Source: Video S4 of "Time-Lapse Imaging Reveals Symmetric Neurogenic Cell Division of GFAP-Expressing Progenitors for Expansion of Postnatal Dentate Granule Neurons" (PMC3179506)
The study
The authors film fluorescent progenitor cells in cultured hippocampal slices from early postnatal transgenic mice, focusing on the dentate gyrus, then fix and immunostain the slices to ask how these cells divide and what their daughters become.

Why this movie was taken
Most of the work used GFAP-eGFP mice. Here a nestin-GFP transgenic mouse (postnatal day 5) was used, because this reporter is said to be on in primary progenitors and also in later progenitors that express only neuronal markers. Single panel, greyscale; brightness is GFP. Confocal z-stacks of a living 350 µm slice, 40x objective; slices were kept in an incubator between time points. The printed clock runs from -2 to 20 hr, where 0 is the time of division; 12 frames, so about 2 h apart. White arrowheads were added by the authors to mark the followed mother cell and its daughters. No scale bar in the frames shown. Fixed and stained at 20 hr; the staining is not in the movie.

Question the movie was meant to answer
How does a nestin-GFP cell divide, and what becomes of its two daughters, including whether their fates are the same or different?

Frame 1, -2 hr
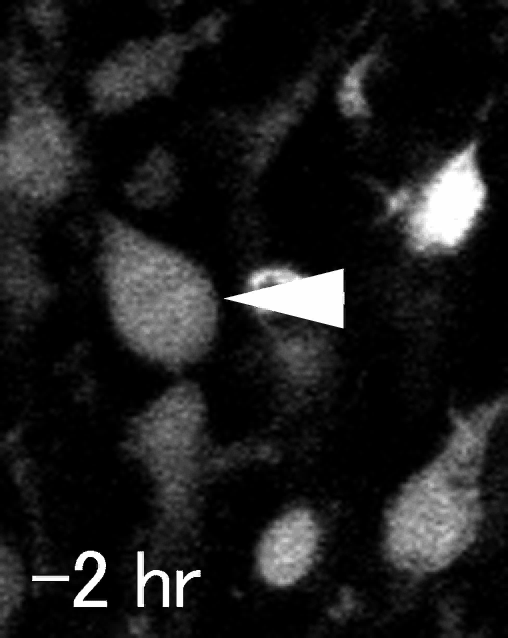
In the early postnatal dentate gyrus, progenitors are still dividing to build the granule cell layer and the pool that will supply it with neurons later. From other work, primary progenitors with glial features (GFAP, nestin) give rise to intermediate cells that take on neuronal markers such as doublecortin while still able to divide. The nestin-GFP reporter spans both stages, and because GFP is long-lived and inherited at division, its brightness lags behind promoter activity and cannot alone reveal a cell's identity. The experiment follows one mother cell through division, then uses staining at 20 hr to ask whether her daughters share a fate.

The mother is still a single, undivided cell, two hours before her division by the movie's clock. She has a large, plump soma that tapers to a short point at one end, with no long process visible, and GFP fills her evenly. She is probably in G2, swollen and perhaps starting to round up, although a process leaving the imaged depth would be missed. Her neighbours are mixed: some carry a thick process, one small oval cell shows none, and one with short processes is far brighter. This fits a population at several stages, though depth also affects brightness.

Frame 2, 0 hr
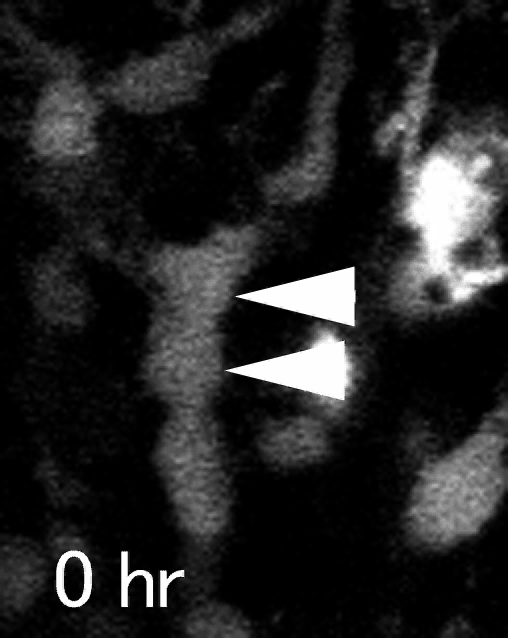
The mother has divided, so mitosis and most of cytokinesis fit within this two-hour gap. That is consistent with the earlier guess of late G2, although neither rounding nor chromosome separation was caught. Her single plump soma is replaced by two smaller bodies, marked by the authors and stacked roughly along her tapered axis. The daughters still touch broadly with only a faint boundary, so they may not have fully separated. The cell beneath them is probably the neighbour that already lay under the mother.

Both daughters carry similar GFP, as expected if cytoplasm was shared evenly; this says nothing yet about fate. They already differ in shape: the upper one flares into two short extensions on the side where the mother tapered, while the lower one is compact. The upper daughter may have inherited a maternal process that was previously out of view, or be regrowing one. The very bright neighbour now looks ragged with dark hollows, perhaps from remodelling, stress or a different optical plane.

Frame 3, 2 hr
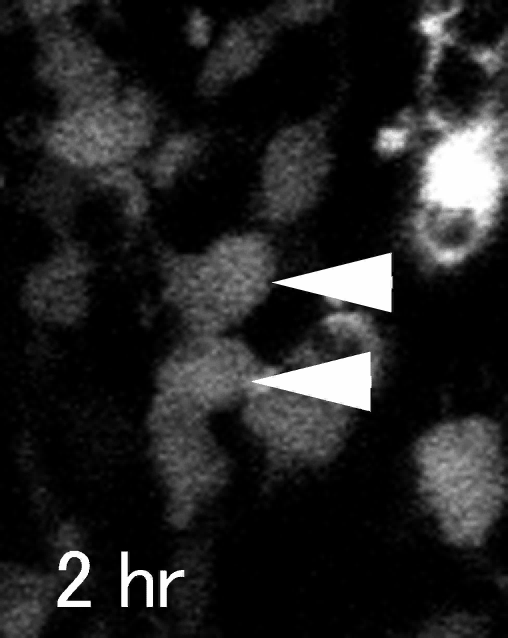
The daughters are separating into two distinct cells as they enter early G1. A notch now cuts in between them on one side and narrows their shared contact, where two hours ago only a faint boundary showed. The cleavage furrow itself would have closed within minutes, so this is more likely re-spreading and loosening adhesion after cytokinesis. GFP cannot show whether the midbody has been cut.

The upper daughter has filled out into a plump, oblique soma, and her two short extensions are now little more than a blunt shoulder. This weakens my suggestion that she kept or was regrowing a maternal process; they were perhaps transient protrusions. The lower daughter is broad and low rather than round. She still presses on the cell beneath and reaches sideways to a plump neighbour that has grown or come into focus against her, so her side may include some of its signal. The sisters' GFP remains similar, so no asymmetry in fate is evident.

The very bright neighbour has changed shape again and now surrounds one round hollow. This probably reflects a large vacuole or an engulfed body, though a shift in focal plane could contribute.

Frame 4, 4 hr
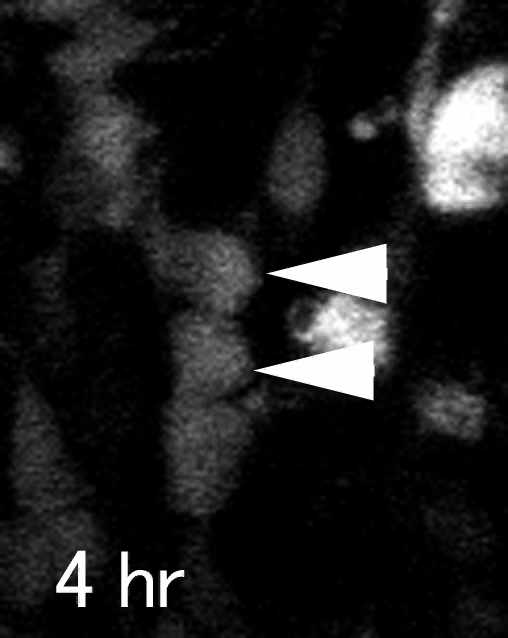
The daughters remain side by side in what is probably early G1, neither migrating away nor extending a long process. A constriction still separates their bodies, but they keep contact, so the loosening seen at 2 hr has not led to dispersal. The lower daughter is compact, and a clearer cleft now separates her from the cell beneath, which supports reading that cell as a separate neighbour. The upper daughter has a rounded body and a broad, dimmer shoulder toward the cells above. This could be a short protrusion or an overlapping neighbour. Their GFP still matches, so fate remains open.

The surroundings change faster. Beside the pair, where a hollow ring lay, there is now a bright, granular body with one small hollow. It may be a motile or phagocytic cell, or a dying one. The very bright neighbour has largely lost its round hollow, so my large vacuole was either transient or out of plane. Other somata have shrunk or vanished, and with 2 h gaps, movement and refocusing cannot be separated.

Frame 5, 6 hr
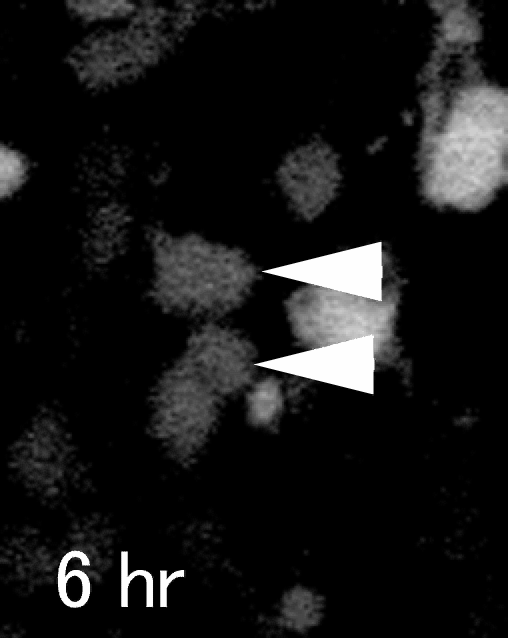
The daughters now appear as two separate bodies. A narrow gap lies between them where they still touched at 4 hr, so the loosening that began after cytokinesis has probably gone further. Faint signal remains in the gap, and thin contacts or a midbody remnant could persist. The authors' marks on the pair are no farther apart than at 4 hr. The gap therefore opened by narrowing of their contact, or by a change in the depth sampled, rather than by the cells travelling apart.

The upper daughter is broad and angular. Her shoulder remains as a blunt corner even though the cells above have faded, so it was more likely part of her than an overlapping neighbour. The lower daughter is smaller and now abuts the cell beneath so closely that the cleft seen at 4 hr is nearly lost; that cell has also tilted. Their size difference could reflect unequal spreading or the depth sampled, and is not evidence of fate.

The sisters have kept their GFP while the faintest cells and the background have dropped out and the brightest neighbour has dimmed. That mixture points to depth or display settings, not promoter shut-off. The granular body beside the pair is now smoother and has lost its hollow, making death less likely.

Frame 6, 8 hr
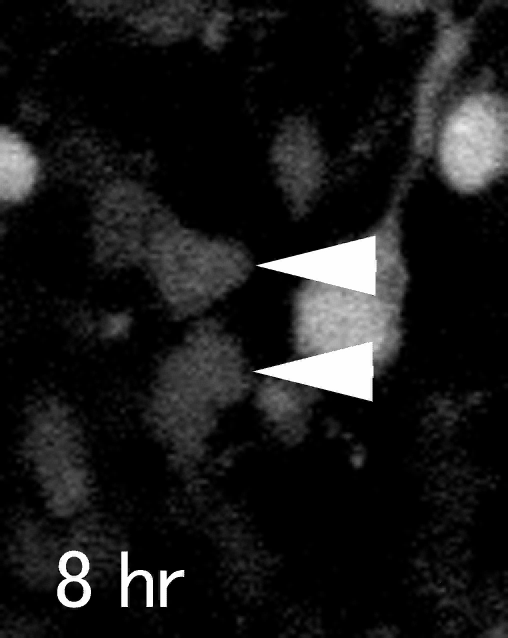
The daughters stay apart but close, probably still in G1, with no sign of migration or a long process. The narrow gap that opened by 6 hr persists, which supports a real separation. The upper daughter now tapers to a blunt point on one side. A dim body abuts her opposite side where only faint signal lay before, so it is more likely a neighbour coming into focus than a new outgrowth. The lower daughter and the cell beneath have no visible boundary, though overlap in depth could explain this. The daughters' GFP still matches, leaving fate open.

Beside the pair, a long tapering process now joins a dimmer soma that overlaps the bright, rounded body. Part of this process was already visible higher up at 6 hr, so it was probably brought into view rather than grown. Its shape resembles a radial progenitor, and I should correct my suggestion of a motile or phagocytic cell: the bright body may simply be a progenitor soma, either this cell's own or an overlapping one.

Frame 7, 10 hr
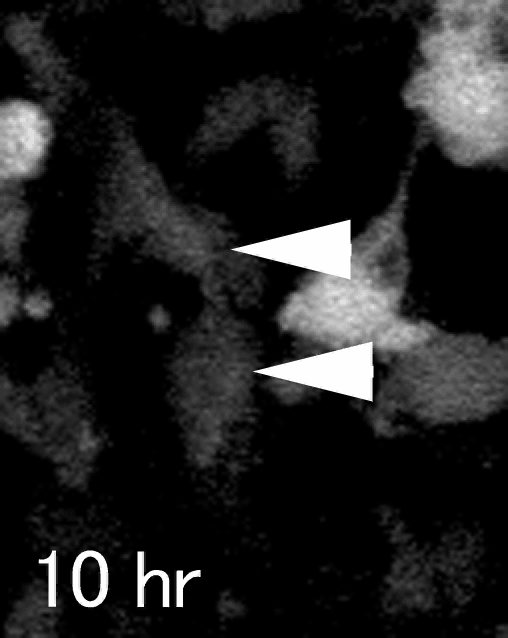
The daughters are elongating but staying close together, probably remodelling their shape as they settle into interphase. The upper daughter has changed from a blunt triangle to a slanted, drawn-out body. She now runs without a visible boundary into the dim body on her far side, so my reading of it as a separate neighbour is less secure: it could be her own broad extension. The lower daughter appears as an upright spindle, although the cell beneath may contribute its lower end.

Faint signal around a small dark space now bridges the gap between them. This could be renewed contact through short protrusions or an overlapping cell, so the separation at 6 to 8 hr may not have been lasting. Their GFP is similarly dim and does not distinguish their fates.

Beside them, the radial-like cell keeps its thin process. Its dim soma is now distinguishable from the bright body, which has become angular, favouring two overlapping cells. The enlarged bright neighbour above could reflect either movement or a change in depth.

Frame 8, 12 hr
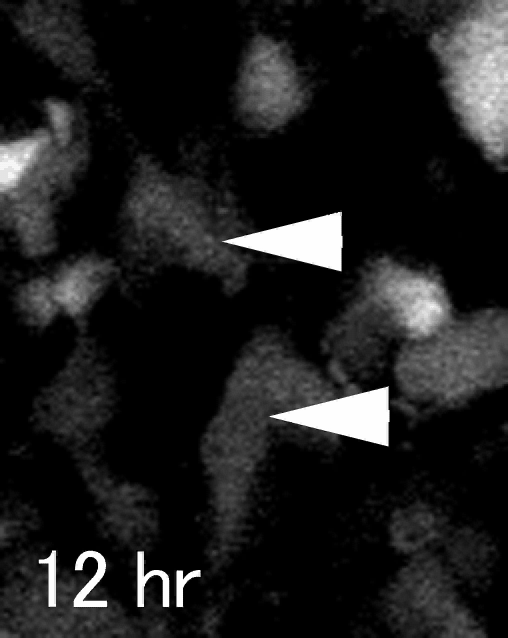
The daughters are now moving apart, with the lower one doing most of the shifting. A wide dark gap replaces the faint bridge seen at 10 hr, so that link was either a brief contact or an overlapping cell. The lower daughter has shifted away from her sister while a dim neighbouring soma to one side moved slightly the other way, so drift of the whole slice does not explain it. This could be the start of migration, or displacement by surrounding cells.

She now has a broad upper body and a tapering tail pointing away from her sister, suggesting polarisation. However, the tail may include the cell beneath, and her side lobe may be the small dim body that lay beside her at 10 hr. The upper daughter is shorter and broader, with a small stub toward her sister; her far extension has retracted or left the plane. Their GFP remains similar, so different behaviour does not yet mean different fate.

The radial-like neighbour's process is no longer visible and the bright body is reduced to a cap, probably partly through refocusing.

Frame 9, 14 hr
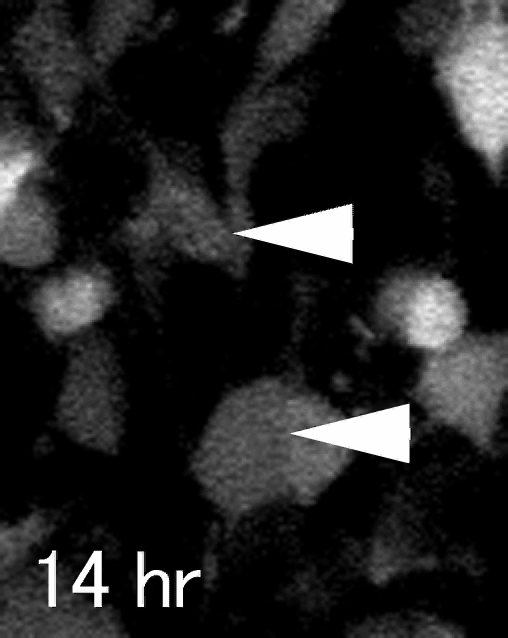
The two daughters now differ clearly in shape. The lower one has lost most of her tapered outline and become a broad, rounded body, with only a faint trace of the tail below. That weakens my suggestion at 12 hr that she was polarising to migrate. She may have retracted the tail and side lobe. However, her outline now covers about a fifth more area than the undivided mother's did and roughly twice her sister's, and it has a dimmer and a slightly brighter part. Two overlapping cells are therefore more likely than one cell that swelled within two hours, although flattening could add to it. Nothing here shows mitosis.

A faint thin strand rises from her toward her sister's side, perhaps a fine process. The upper daughter stays angular and nearly in place. The distance between the authors' marks has grown by about a sixth since 12 hr, so the separation is still increasing. A tapering process from above now reaches the upper daughter's edge; it could be her own but more likely belongs to the neighbour there.

Where the dim soma beside the bright body lay, only small fragments remain. It could have left the plane or broken down. The lower daughter's slightly stronger GFP may reflect overlap or depth, so fate remains open.

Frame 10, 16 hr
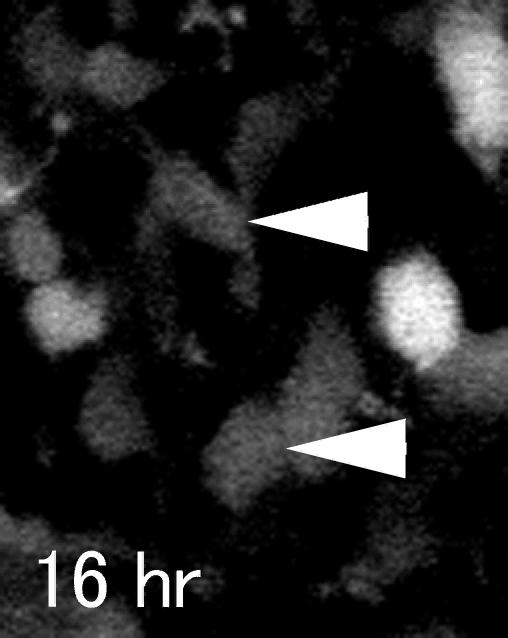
The sisters are still drawing apart, and over these two hours it is the upper daughter who shifts, away from the lower one, while neighbours to the side drift slightly the other way or stay put. She has become a slanted, narrower body with a short, dim stub on her lower side and a fainter limb opposite. These may be exploratory processes, though other cells could contribute. Her shift could be early migration, or neighbours pushing her. The process from above now looks more like the neighbour's.

The lower daughter's rounded mass has opened into two joined lobes, which strengthens the idea at 14 hr that two cells overlap there. One lobe is a compact, tilted body; the other rises as a broad taper toward her sister's level, with notches between them. The arrowhead tip lies near their junction, so I cannot assign either lobe securely. The taper could instead be her own thick extension, replacing the faint strand seen at 14 hr. A second division seems unlikely: the two parts were already hinted at, and neither lobe has the rounded form expected just after mitosis.

The sisters' GFP is similarly dim, so fate is unresolved. The nearby bright cell is now a full oval, probably partly through a depth change.

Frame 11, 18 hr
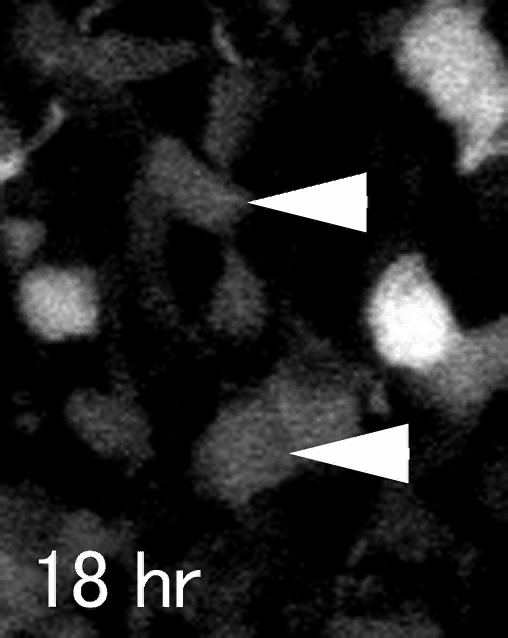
The daughters continue to separate slowly late in the recording, and neither has clearly divided again. The distance between the authors' marks has grown by about a tenth since 16 hr. Nearly all of this comes from the upper daughter, who shifts farther away while the lower mass stays almost in place. One side neighbour drifts part of the way in the same direction, so tissue movement may contribute.

The lower mass has drawn together: the tall taper seen at 16 hr has shrunk to a faint haze, and the notches between the lobes have filled to leave one broad, oblique body. If the taper was her own extension, she has probably retracted it. If it was an overlapping cell, that cell has shifted behind or beside her. The loss of the two-lobed outline also gives no support to a second division.

The upper daughter is now a compact wedge with her fainter limb still present. The stub beneath her has become a plump teardrop, nearly detached and joined only by a thin neck, so my reading of it as an exploratory process now looks less likely than a neighbouring cell entering the plane. The daughters' GFP remains similarly dim, leaving fate to the staining at 20 hr.

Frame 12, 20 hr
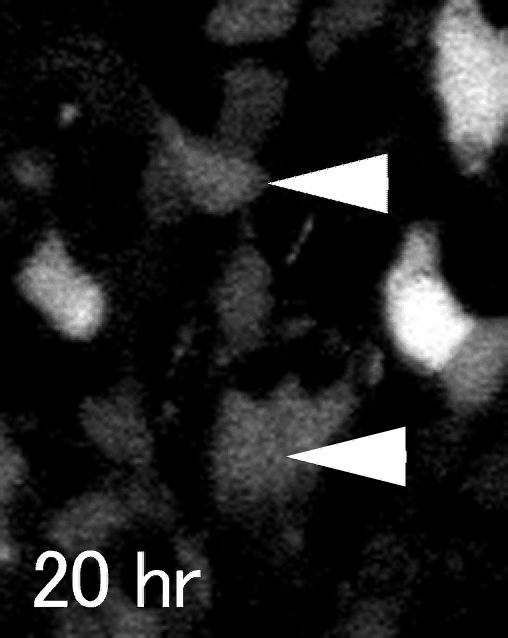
Both daughters have survived to the end of the recording as separate cells, with no visible second division. They are still moving apart: the upper daughter has shifted a little farther from her sister, toward the cell above, which now meets her edge. The oval body between the sisters is now clearly set apart from the upper daughter, with only a faint wisp at the former neck, which strengthens the reading of it as a neighbour. She remains a compact wedge, while the drooping part of her fainter limb has retracted or left the plane.

The lower daughter's mass has become smaller, losing roughly an eighth of its area, and now shows short peaks facing her sister. She may be contracting and remodelling her surface, or an overlapping cell may be slipping away or out of plane. Nearby, the brightest cell and the bright cell on the opposite side have both become more tapered, so shape change is not special to the sisters.

The daughters' similar GFP fits shared inheritance of a stable reporter, not proof of a shared fate. The movie shows one division followed by separation; identity must come from the staining.

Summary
In the early postnatal dentate gyrus, dividing progenitors supply new granule neurons and can also renew the progenitor pool. Nestin-GFP labels several stages, and inherited GFP keeps daughters visible after division. At -2 hr the followed mother was one large, tapered soma with no long process in view. By 0 hr she had become two touching daughters of similar GFP brightness; mitosis itself fell between frames. Their contact narrowed from 2 to 4 hr and gave way to a narrow gap at 6 to 8 hr, while the authors' marks stayed about equally far apart. At 10 hr faint signal bridged them again, from brief contact or an overlapping cell. A wide gap was present from 12 hr, opened mostly by the lower daughter. The distance between the marks roughly doubled from 4 to 14 hr and nearly tripled by 20 hr. After 14 hr the upper daughter did most of the moving; side neighbours did not move away with her to the same extent, so slice drift alone does not explain it, although local deformation may contribute. She extended and shortened, ending as a wedge. At 14 hr the lower daughter's mass was larger than the undivided mother, so it probably overlapped another cell; it then shrank. Neither visibly died or clearly divided again.

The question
The movie answers this partly. It shows one nestin-GFP cell producing two daughters between -2 and 0 hr, with similar GFP and no convincing inequality at birth. The 4 hr frame shows two bodies in contact; 14 and 20 hr show them well apart and still present. It does not show whether their fates match. Similar brightness fits shared inheritance of stable GFP, and the later shape differences are confounded by depth and overlap. Neither daughter shows a clear long radial process, but that does not establish neuronal identity. A symmetric fate is compatible with these frames but unproven; the 20 hr staining must decide.

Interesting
1. The sisters stay close for about 10 hours, then part more widely, first mainly through the lower and later through the upper. Adhesion may persist after cytokinesis until migration begins, or neighbours may push them apart. In live slices, intermediate progenitors migrate in a stop-and-go way [PMC7159924], which would fit. I am fairly sure of the separation, unsure of its cause. Faster three-dimensional imaging with a membrane label, plus N-cadherin or migration blockade, would test this.

2. The mother shows no long radial process before dividing. She may be a later-stage progenitor, or may have retracted a process, or it may lie out of plane. Shape is a weak guide at this age: before P7, GFAP-positive cells in the hilus lack the radial orientation of adult type-1 cells [PMC4423450]. My confidence is low. Sparse membrane labelling from earlier, followed by GFAP and doublecortin staining, would distinguish these.

3. Neighbouring cells differ greatly in GFP and repeatedly change outline; the brightest showed dark hollows at 0 hr and one round hollow at 2 hr. This could reflect differing promoter activity or stage, and a vacuole or engulfed material. The brightness differences are clear, the hollow's meaning is not. Stage markers and lysosomal labelling, in slices and freshly fixed tissue, would help.

